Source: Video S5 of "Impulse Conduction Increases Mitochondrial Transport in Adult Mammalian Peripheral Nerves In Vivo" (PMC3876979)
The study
The authors expose the saphenous nerve in living, anaesthetised adult mice, label its mitochondria and use confocal time-lapse imaging to ask how impulse activity relates to mitochondrial behaviour in axons. They compare naive, sham-stimulated, 1 Hz and 50 Hz stimulated nerves.

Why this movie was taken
It is an example from the 50 Hz group. The nerve was de-sheathed in the thigh and stimulated electrically on the proximal side; conducted compound action potentials were recorded distally. Red is TMRM, a dye that accumulates in polarised mitochondria, including those of Schwann cells. Single panel; axons run roughly left to right, with the foot to the right (rightward is anterograde, leftward is retrograde). The caption places a node of Ranvier in the second axon from the top. It says asterisks mark two unmyelinated axons and a blue arrow tracks one mitochondrion; neither mark is evident in the first and last frames. Frames are about 2 s apart; the printed clock runs 0 to 198 s. Scale bar 10 µm. The exact mouse strain is not stated for this movie.

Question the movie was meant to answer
How do mitochondria of different sizes behave in axons conducting at 50 Hz, along the axon and around the node?

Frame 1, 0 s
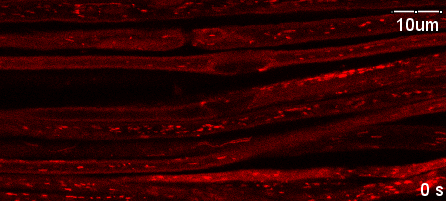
These are living sensory fibres of the saphenous nerve, most of them apparently myelinated, each axon wrapped by a chain of Schwann cells. Impulses jump between nodes of Ranvier, where Na+ enters, and the Na+/K+ pump then spends ATP to restore the gradients. Mitochondria supply much of that ATP. From other work, kinesin carries them toward the terminals and dynein toward the cell body along microtubules, while many stay docked. Firing at 50 Hz should raise demand, so the experiment asks whether mitochondria of different sizes travel, pause or gather differently, especially near nodes.

At clock zero many mitochondria hold a membrane potential, since TMRM has concentrated in discrete bodies lying mostly along the fibres. They range from short rods about 1 µm long to a thin profile of roughly 10 µm in a lower fibre, which could be one mitochondrion or several end to end. In the second fibre, the myelinated segments round off at a narrow dark gap, the node, with a few mitochondria in the flank on the foot side. The dark oval swelling the third fibre is probably a Schwann cell nucleus, with polarised mitochondria at one end. The dense row edging a middle fibre may also be glial, or an unmyelinated bundle. One frame cannot show movement or any effect of stimulation.

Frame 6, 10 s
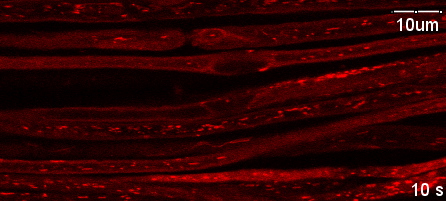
Axonal transport is running, and the second fibre carries mitochondria toward the foot while others hold their place. Beyond the node, a rod about 2 µm long advances steadily for roughly 9 µm in 10 s, or about 0.9 µm/s. It passes a shorter mitochondrion that stays almost still. That speed and direction fit kinesin on microtubules, with the stationary neighbour probably anchored, so the choice between moving and docking is made by each mitochondrion rather than by the whole axon. The rod also keeps its TMRM signal, so it travels polarised. On the body side of the node, another mitochondrion appears to approach it, from about 19 to 14 µm away between 4 and 10 s.

In the third fibre, several short mitochondria barely shift, and the roughly 10 µm profile lower down also stays. A short length alone therefore does not ensure movement. At 6–8 s a small, faint polarised body lies inside the nodal gap, so a mitochondrion is probably passing through; none has visibly gathered beside it. Without the unstimulated nerves, none of this can yet be credited to 50 Hz firing.

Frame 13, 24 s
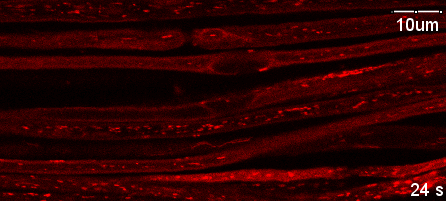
Transport in the second fibre is now visibly saltatory: a single mitochondrion runs, slows and can drop out, rather than cruising steadily. The rod beyond the node keeps moving toward the foot at about 1 µm/s until 14 s, then advances only about 0.4 µm by 16 s, and is no longer identifiable there at 20 s. It may have resumed its run or left the focal plane. A brief change in motor engagement, a roadblock or tethering could each slow it.

The mitochondrion approaching the node from the body side gains roughly 3 µm by 14 s, then dims. A fainter body, probably the same one a little out of focus, carries on at about 0.6 µm/s. By 24 s it has passed the resident docked 4–5 µm from the node and lies about 3 µm short of the gap, so a docked mitochondrion does not block the way.

The lower fibre carries traffic both ways. One mitochondrion about 2.3 µm long runs footward at roughly 1.4 µm/s from 10 to 16 s. Another, about 2.4 µm long, holds until 18 s and then runs toward the cell body at about 1.1 µm/s, which fits dynein. The third fibre's short mitochondria and the long lower profile remain in place, probably docked.

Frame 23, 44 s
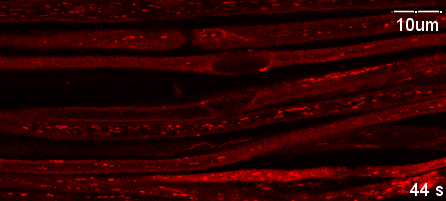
Traffic toward the foot continues in several axons. In a lower fibre, a thin mitochondrion about 2 µm long creeps roughly 4 µm footward from 34 to 44 s, slowing as it goes. A shorter one ahead covers 5 µm from 38 to 44 s. The dense row edging the middle fibre also changes: polarised bodies at its body-side end shift footward by about 0.4–0.5 µm/s. That favours an unmyelinated axon over my glial alternative, while a mitochondrion just beside it stays put.

At the node, the mitochondrion that had passed the docked resident moves on at about 0.6 µm/s, and a faint polarised body sits in the gap from 30 to 34 s. By 40 s a mitochondrion has appeared about 2 µm beyond the gap, joining the one about 5 µm out. This sequence makes a crossing likely, with a pause of a few seconds inside the node, although the body is too faint there to follow with certainty. A group of short mitochondria lies 9–13 µm away on the body side by 44 s, apparently advancing, which looks like passing traffic rather than accumulation.

The long lower profile stays, but a gap suggests two mitochondria end to end.

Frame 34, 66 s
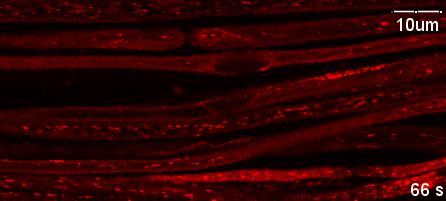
Transport continues in the lower fibre, where a short and a long mitochondrion now behave differently side by side. One a little over 1 µm long advances about 4–5 µm footward from 56 to 66 s (about 0.5 µm/s), roughly half the speed of the earlier rod. Another ahead of it covers about 4 µm between 44 and 48 s. A profile of 4–5 µm beside their path stays put, so the track is open and that longer mitochondrion is probably tethered. Elongated mitochondria in the neighbouring fibre also hold their places.

Near the node, one of the body-side group advances about 8 µm between 44 and 56 s. It passes the resident about 4 µm from the gap without stopping, slows, and reaches the edge of the gap by 58 s, where it is lost. A crossing is likely but not followed through. The two foot-side mitochondria stay where they were, so arrivals are not adding to them. This turnover favours passing traffic over build-up. The thin profile's body-side segment looks longer by 66 s, perhaps because more of it entered focus.

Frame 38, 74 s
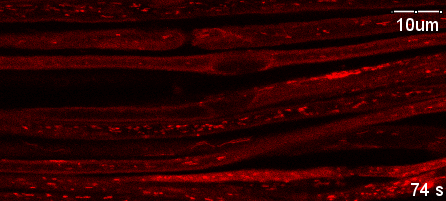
Mitochondria keep running toward the foot past docked neighbours. In the lower fibre a mitochondrion a little over 1 µm long covers about 2 µm between 66 and 68 s, roughly 1 µm/s, and then fades or passes out of view. The 4–5 µm profile beside its path still does not move, consistent with tethering rather than a blocked track.

The dense row also receives traffic. A rod about 2 µm long approaches its body-side end, advancing roughly 2 µm from 70 to 74 s (about 0.5 µm/s). The brightest cluster ahead stays in place and thickens slightly, so arriving mitochondria may be slowing or overlapping there; focus could also contribute. This movement strengthens the case for an unmyelinated axon.

In the fibre below the row, a profile about 4 µm long shows a break from 68 s, but its two ends do not separate or move. Its middle may simply have left focus, so fission is not established. The mitochondrion about 4 µm from the node on the body side holds its place throughout, as a docked one would, and no others gather around it.

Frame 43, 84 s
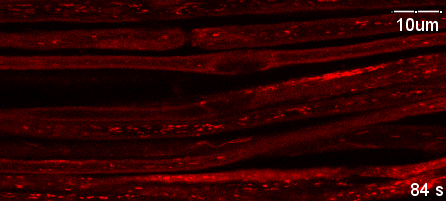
Mitochondria arriving from the body side appear to be joining the bright cluster in the dense row. The rod that was approaching covers roughly 5 µm from 74 to 80 s and becomes indistinguishable from the cluster's trailing edge, while others follow it. The cluster then extends toward the cell body with little change at its foot-side end. Arrivals may be queueing behind slower or docked mitochondria, or merely overlapping below the resolution; fading of the third fibre's nuclear outline shows that a focus shift contributes.

In the second fibre, beyond the node, a mitochondrion about 1 µm long runs some 6 µm footward by 80 s (about 1 µm/s). Another follows from 78 to 84 s at similar speed, so fast anterograde traffic persists.

The mitochondrion about 4–5 µm from the node on its body side remains docked. On the foot side, one body shifts about 1.5 µm farther from the gap between 74 and 80 s, so some mitochondria near the node are only pausing. No crowd forms. In the fibre below the row, the broken profile is continuous again by 84 s with its ends unmoved, so it had not divided.

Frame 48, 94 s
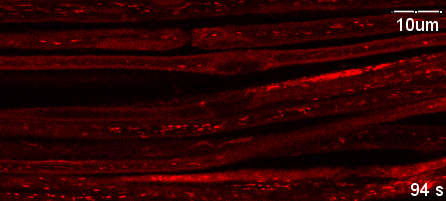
Retrograde transport now shows in the third fibre, where earlier notes found only mitochondria holding station. A mitochondrion just under 1 µm long drifts slowly toward the cell body, runs at about 1.0–1.3 µm/s from 86 to 92 s, and then almost stops, having covered 7–8 µm. That direction fits dynein; the abrupt halt could reflect lost motor engagement or tethering. It keeps its TMRM signal, so retrograde movement here does not mean it has depolarised.

In the second fibre, beyond the node, a similarly short mitochondrion runs about 6 µm footward in 6 s and passes a stationary neighbour. Small mitochondria can thus be fast in either direction, or docked.

The dense row's bright core stays put while gaps open nearer its foot-side end, which extends slightly. Some mitochondria may be leaving ahead of a docked core, though focus could contribute. Beside the node, the few resident mitochondria remain without an obvious crowd.

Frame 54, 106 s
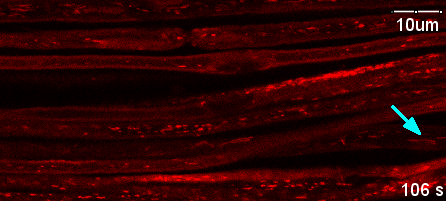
Retrograde transport is repeated in the third fibre, so the earlier run was part of continuing traffic. Two short mitochondria enter or run there toward the cell body: one waits until 96 s, jumps about 2 µm by 98 s, then slows, covering roughly 4.5 µm in all. The other covers about 6 µm between 96 and 106 s. The mitochondrion that had halted by 94 s holds for around 8 s, then lies about 4 µm farther on by 106 s. Its stop was therefore a pause, perhaps while dynein disengaged or a tether held it. All keep their TMRM signal.

The second fibre proves bidirectional too. Beyond the node, a mitochondrion about 2 µm long moves roughly 6 µm toward the cell body between 94 and 106 s (0.5 µm/s), while on the body side others continue footward at just under 1 µm/s. One small mitochondrion has crept to within about 1 µm of the gap by 98 s and stays there.

The newly placed arrow marks a dim mitochondrion 5–6 µm long in a lower fibre. It was not distinct there at 94 s, so it may have moved in or come into focus; its direction is not yet secure.

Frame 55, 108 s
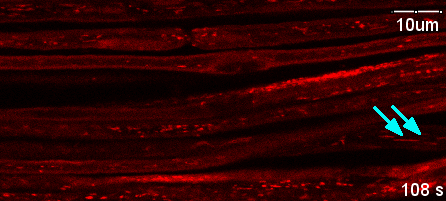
Retrograde transport now carries a large mitochondrion as well as small ones. The arrowed profile in the lower fibre, about 5 µm long, lies roughly 3–4 µm nearer the cell body after 2 s. If it is the same mitochondrion, as the paired arrows imply, it runs at about 1.5–2 µm/s, faster than the short mitochondria measured so far. A small kinked profile nearer the cell body in the same fibre stays put, so tissue drift cannot explain the shift.

The direction fits dynein, and several motors may share so long a cargo. Length therefore does not fix a mitochondrion in place, which fits the earlier idea that immobile long ones are docked rather than too big to move. It looks sharper and brighter than before, probably from better focus, and keeps TMRM, so it travels polarised.

Two frames cannot tell sustained travel from a brief run. The few mitochondria beside the node show no clear change.

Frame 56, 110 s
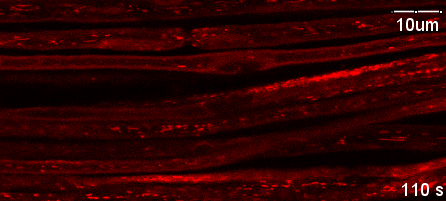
Opposing motor traffic now shows in the lower fibre. The large mitochondrion, still about 5 µm long, moves roughly 3 µm farther toward the cell body in 2 s (about 1.5 µm/s). This matches the preceding step, so it is making a sustained run rather than a single jump, and the shape and speed strengthen the case that it is the same mitochondrion.

A profile about 3 µm long, just ahead of it at 108 s, lies beside it by 110 s, some 2.5 µm nearer the foot. If it is the same one, dynein-driven and kinesin-driven cargoes are passing on neighbouring tracks, probably separate microtubules. The small kinked mitochondrion nearer the cell body still holds its place, so each cargo's own motors and tethers decide its fate.

In the third fibre, a short mitochondrion moves about 1.8 µm toward the cell body (0.9 µm/s); here the large one is faster. The few mitochondria around the node show no clear build-up.

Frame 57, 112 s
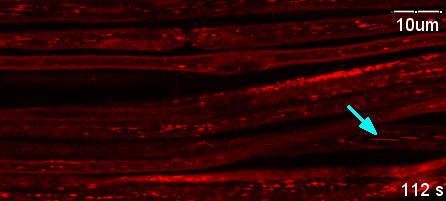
The two mitochondria passing in the lower fibre have now cleared each other. This supports dynein-driven and kinesin-driven cargoes using separate tracks, because each kept its direction through the meeting. The large one, still about 5 µm long, moves on toward the cell body but gains only about 1.2 µm in 2 s (0.6 µm/s, less than half its earlier pace). The roughly 3.5 µm profile runs about 2.3 µm footward (1.1 µm/s), so a fairly long mitochondrion can also travel anterogradely. The slowing could reflect fewer engaged motors, drag from the encounter or a passing obstacle; one step cannot decide. Two short mitochondria beside them and the kinked one stay put, which rules out drift.

In the third fibre, two short mitochondria each move about 1.1 µm toward the cell body, matching the large one. Its speed advantage at 110 s was therefore momentary, and size alone does not set the pace. The node's few mitochondria show no build-up.

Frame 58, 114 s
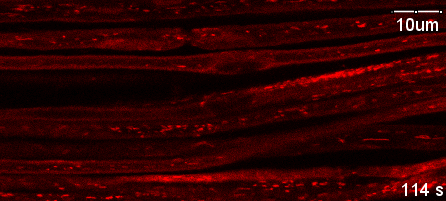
The large mitochondrion in the lower fibre continues its dynein-directed run and regains speed. Still about 5 µm long, it moves roughly 2 µm toward the cell body in 2 s (about 1 µm/s, against 0.6 in the preceding step). The slowing was therefore brief, and its recovery after the two cargoes separated fits transient drag from the encounter, although ordinary variation in motor engagement would look the same. The kinked mitochondrion and one dim short neighbour stay put, so the tissue is not drifting.

The footward profile has probably advanced a further 2.5–3 µm. A looped body now lies there, perhaps that mitochondrion overlapping another, so its identity is less certain; overlap is not evidence of fusion.

In the third fibre, one short mitochondrion moves about 1.7 µm toward the cell body while another, a few micrometres nearer the foot, barely shifts. Pausing is again decided cargo by cargo. The node still shows no build-up.

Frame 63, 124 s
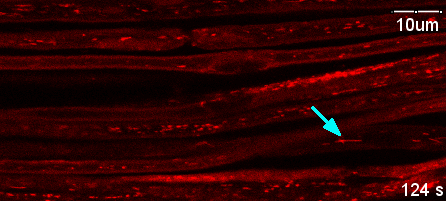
The large mitochondrion in the lower fibre sustains its dynein-directed run but slows as it meets the docked, kinked one. Its trailing end moves about 3 µm toward the cell body from 114 to 118 s, only about 0.4 µm by 120 s, then roughly 1 µm per step. By 124 s its front overlaps the kinked mitochondrion, which has not moved. The docked body may hinder it, but continued advance shows that it does not block the path. It may be sliding past on a neighbouring microtubule; overlap alone is no sign of fusion.

A mitochondrion about 1.5 µm long, distinct beyond the large one's trailing end by 120 s, runs footward at 1.2–1.4 µm/s. It probably emerged from overlap, since the large one had not shortened as fission would predict.

In the third fibre, two short mitochondria each travel about 7 µm toward the cell body, including the one that barely shifted earlier. One brakes from about 1 to 0.25 µm/s. The node shows no clear build-up.

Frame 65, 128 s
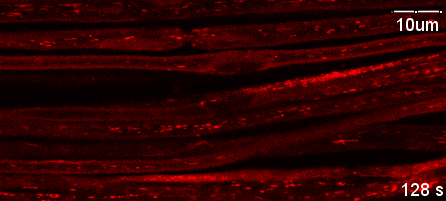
The large mitochondrion in the lower fibre has nearly stalled while overlapping the docked, kinked one. Its trailing end gains only about 0.5–0.7 µm toward the cell body in 4 s, roughly 0.15 µm/s against 1 µm/s or more earlier. Its length is still about 5 µm and it keeps TMRM, so depolarisation does not explain the stop. Steric hindrance, tethering at the same spot or ordinary loss of dynein engagement would all look like this. My earlier reading that the docked body does not block the path is therefore less secure. Short mitochondria farther toward the foot still appear to move footward in this axon, so the halt belongs to this cargo.

In the third fibre, three short mitochondria run toward the cell body. One accelerates from about 0.9 to 1.4 µm/s as another slows from 1.2 to 0.5 µm/s, again showing independent control of each cargo.

At the node, several mitochondria lie within about 5 µm of the gap on the body side, one of them against its edge. A small polarised body enters the gap by 126 s and lies nearer its foot side at 128 s, so mitochondria are passing into the node rather than only collecting before it.

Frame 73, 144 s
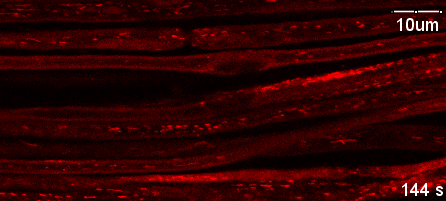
The large mitochondrion in the lower fibre has turned its near-stall into a sustained stop, still crossing the docked, kinked one. Its trailing end shifts by no more than about 0.5 µm overall in 16 s, while its length and TMRM signal hold, so it remains polarised. In the same axon, a mitochondrion about 1.5 µm long lies just footward at 134 s and runs roughly 1.5 µm farther by 136 s (about 0.8 µm/s). The axon still supports transport, which favours a local obstacle, tethering or lost dynein engagement over general failure.

The dense row's body-side end draws about 2–3 µm footward while its bright core stays, as if the last arrivals are closing up behind a docked group.

The second fibre shows the clearest crossing so far. A mitochondrion leaves the body-side edge at 136 s, lies in the nodal gap at 138 s and is on the foot side by 140 s, at about 0.6 µm/s. Several others sit within 5 µm on the body side around 132–136 s, so arrivals seem to slow and queue briefly at the narrow node. Beyond it, another mitochondrion moves about 2 µm farther out between 136 and 140 s.

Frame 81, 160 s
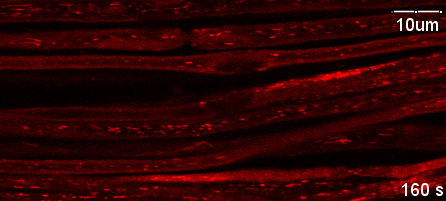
The large mitochondrion in the lower fibre stays parked across the docked, kinked one, while kinesin-directed traffic runs past on the same stretch of axon. A mitochondrion about 3 µm long, lying alongside the pair at 146 s, travels roughly 6 µm footward by 154 s, speeding up from about 0.5 to 1 µm/s. Usable tracks therefore remain beside the crossing, so the stop reflects this cargo's own tether, motor state or lane rather than a blocked axon. A shorter mitochondrion reaches the body-side end at 150 s; one of similar size beyond the crossing at 158 s may be the same, having slipped through. Late on, both ends of the large one shift about 1–1.5 µm toward the cell body, so it probably creeps a little, though overlap blurs its outline.

In the second fibre, another mitochondrion crosses the node footward: it is in the gap at 146 s and about 2.5 µm beyond it by 154 s (0.4 µm/s), and the body-side queue thins. In mouse motor axons, anterograde mitochondria also slow and pause more at nodes (PMC11544082). Farther out, a mitochondrion about 2 µm long runs the other way, covering roughly 8 µm toward the node between 148 and 158 s.

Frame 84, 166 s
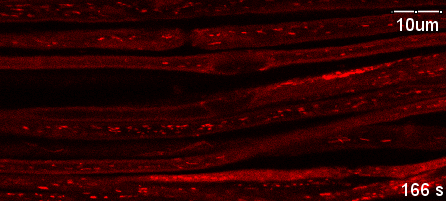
The crossing in the lower fibre remains permeable to kinesin-directed traffic while the large mitochondrion stays parked. A mitochondrion about 2 µm long, probably the tip protruding footward from the crossing at 160 s, separates by 162 s and runs on at about 1.3 µm/s. A second appears to emerge on a slightly different line at 164 s, then advances about 2 µm in 2 s. Overlap hides their starting points, so passage through is the best reading, though a piece splitting off cannot be excluded. The large one makes no further progress after its small late creep. A local tether or lost dynein engagement still fits best.

In the third fibre, a short mitochondrion runs about 4 µm toward the cell body in 4 s, then brakes to roughly 0.5 µm/s. In the second fibre, the mitochondrion approaching the node from the foot side covers another 3 µm (0.5 µm/s), and its leading tip is about 4 µm from the gap at 166 s. A group lies 11–18 µm short of the node on the body side, so traffic converges from both directions while the few residents beside the gap show no clear build-up.

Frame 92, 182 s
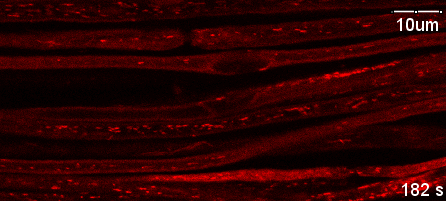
The parked mitochondrion in the lower fibre rocks without net progress, while the two bodies that left the crossing run on footward (about 1.2 µm/s for the trailing one) and then leave view. Between 166 and 172 s both of its ends shift about 1.5 µm toward the cell body, and by 180 s both have swung back. Because the ends move together, movement of the whole organelle fits better than another one slipping through. It is probably held at one point, with motors or neighbouring traffic tugging at it.

Retrograde transport appears in the fibre just above: a short mitochondrion runs 4–5 µm toward the cell body from 176 to 180 s (1.1 µm/s), then slows. In the third fibre, the braked one creeps at about 0.3 µm/s while another ahead falls from 0.9 to 0.4 µm/s.

The dense row's core keeps its rear edge while thinning, and its leading bodies advance about 1 µm footward, although focus may contribute. In the second fibre, the mitochondrion approaching from the foot side creeps to about 2 µm from the node and is not seen to enter. Fewer mitochondria flank the body side of the gap, again opposing progressive accumulation.

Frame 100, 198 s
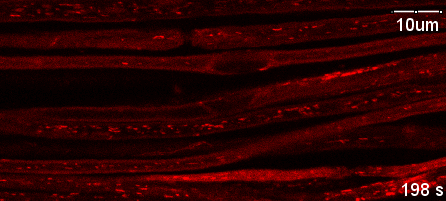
The movie closes with the large mitochondrion in the lower fibre still parked across the docked, kinked one, giving roughly 70 s of arrest after its fast dynein-directed run, apart from small creeps and rocking. Its outline dims but traffic beside it runs both ways. A body beyond the crossing moves about 4.5 µm footward between 184 and 188 s (1.1 µm/s), while a mitochondrion about 1.5–2 µm long comes back toward the cell body, covering roughly 8 µm from 184 to 194 s before it brakes and holds a few micrometres short of the crossing. Dynein-directed transport therefore still works in this axon, so the long stop fits a local tether or hindrance better than a general loss of motor activity.

In the third fibre, the creeping mitochondrion covers only about 3 µm toward the cell body in 16 s (0.2 µm/s). In the second, short mitochondria arrive from the body side by 192 s, then linger about 4–7 µm before the node. They may be slowing in the paranodal region, as earlier arrivals did before crossing; the group is too brief to show accumulation.

Length alone has not predicted motility.

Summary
Axons in this nerve carry polarised mitochondria in both directions while anchoring many others, probably using kinesin toward the foot and dynein toward the cell body. By 10 s, the second fibre moves a 2 µm rod footward at about 0.9 µm/s past a stationary neighbour. Later notes show runs, pauses and restarts, so each mitochondrion's motors and tethers probably set its fate. The third fibre shows almost only retrograde traffic, with one mitochondrion pausing about 8 s before restarting.

In the lower fibre, a 5 µm mitochondrion runs toward the cell body from 106 s, at up to 1.5–1.8 µm/s. It passes footward traffic at 108–112 s, meets a docked, kinked mitochondrion by 124 s and stays there from about 128 s, still polarised, rocking by about 1.5 µm while others pass. The dense row keeps a bright core. Single bodies can be followed footward into its body-side end (32–44, 74–80 s), so it receives real traffic, although focus also changes how full it looks.

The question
The movie answers this partly. Under 50 Hz stimulation, short mitochondria (about 1–2 µm) run at roughly 0.5–1.4 µm/s in either direction, or stay docked. Some longer ones stay put, yet the 5 µm one matches or exceeds the short ones (106–114 s) before stopping, and a 3 µm one runs footward (146–154 s). Length alone therefore does not predict motility here, although one large runner is little evidence about large mitochondria generally; in mouse motor axons, stationary mitochondria are on average longer than moving ones (PMC11544082).

At the node, mitochondria cross. Two pass footward through the gap at 136–140 and 146–154 s, at about 0.4–0.6 µm/s, and others probably do so at 6–8, 30–40 and 126–130 s. Arrivals wait close to the body-side edge at about 98–146 s and then thin out, a transient queue rather than lasting accumulation.

In the paper's naive and sham example movies, most mitochondria are stationary; the same tracking gives several-fold fewer runs per tissue area, mostly slower, and no followed mover longer than about 2.6 µm. The 1 Hz example also has fewer, whereas the other 50 Hz example has movers up to 7–8 µm. This fits activity increasing traffic and mobilising large mitochondria, but single fields that differ in mitochondrial density and focus cannot establish it.

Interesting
1. The large mitochondrion stops where it overlaps a docked one, while smaller mitochondria pass and dynein-directed traffic continues nearby. This could be steric hindrance, shared tethering or attempted fusion. I am confident of the stop but not its cause. Photoactivating a matrix marker in one partner would test fusion; labelling microtubules and the anchor syntaphilin would test the others.

2. Neighbouring fibres differ in traffic. The third runs almost wholly toward the cell body, with no clear footward run; the second is mainly footward but carries slower retrograde mitochondria beyond the node (90–112, 148–178 s). This might reflect fibre type, local state or sampling through a thin optical section. I am fairly sure of the difference, unsure of its cause. Volume imaging with fibre-type markers, before, during and after stimulation, would test it.

3. Mitochondria seem to slow and wait at the node before passing. The narrowed axon could crowd its microtubules, or Na+ entry and local ATP use could slow motors. Confidence is moderate for the slowing, low for the cause. Kymographs through many nodes at 0, 1 and 50 Hz, with a local ATP or Ca2+ sensor, would separate these.

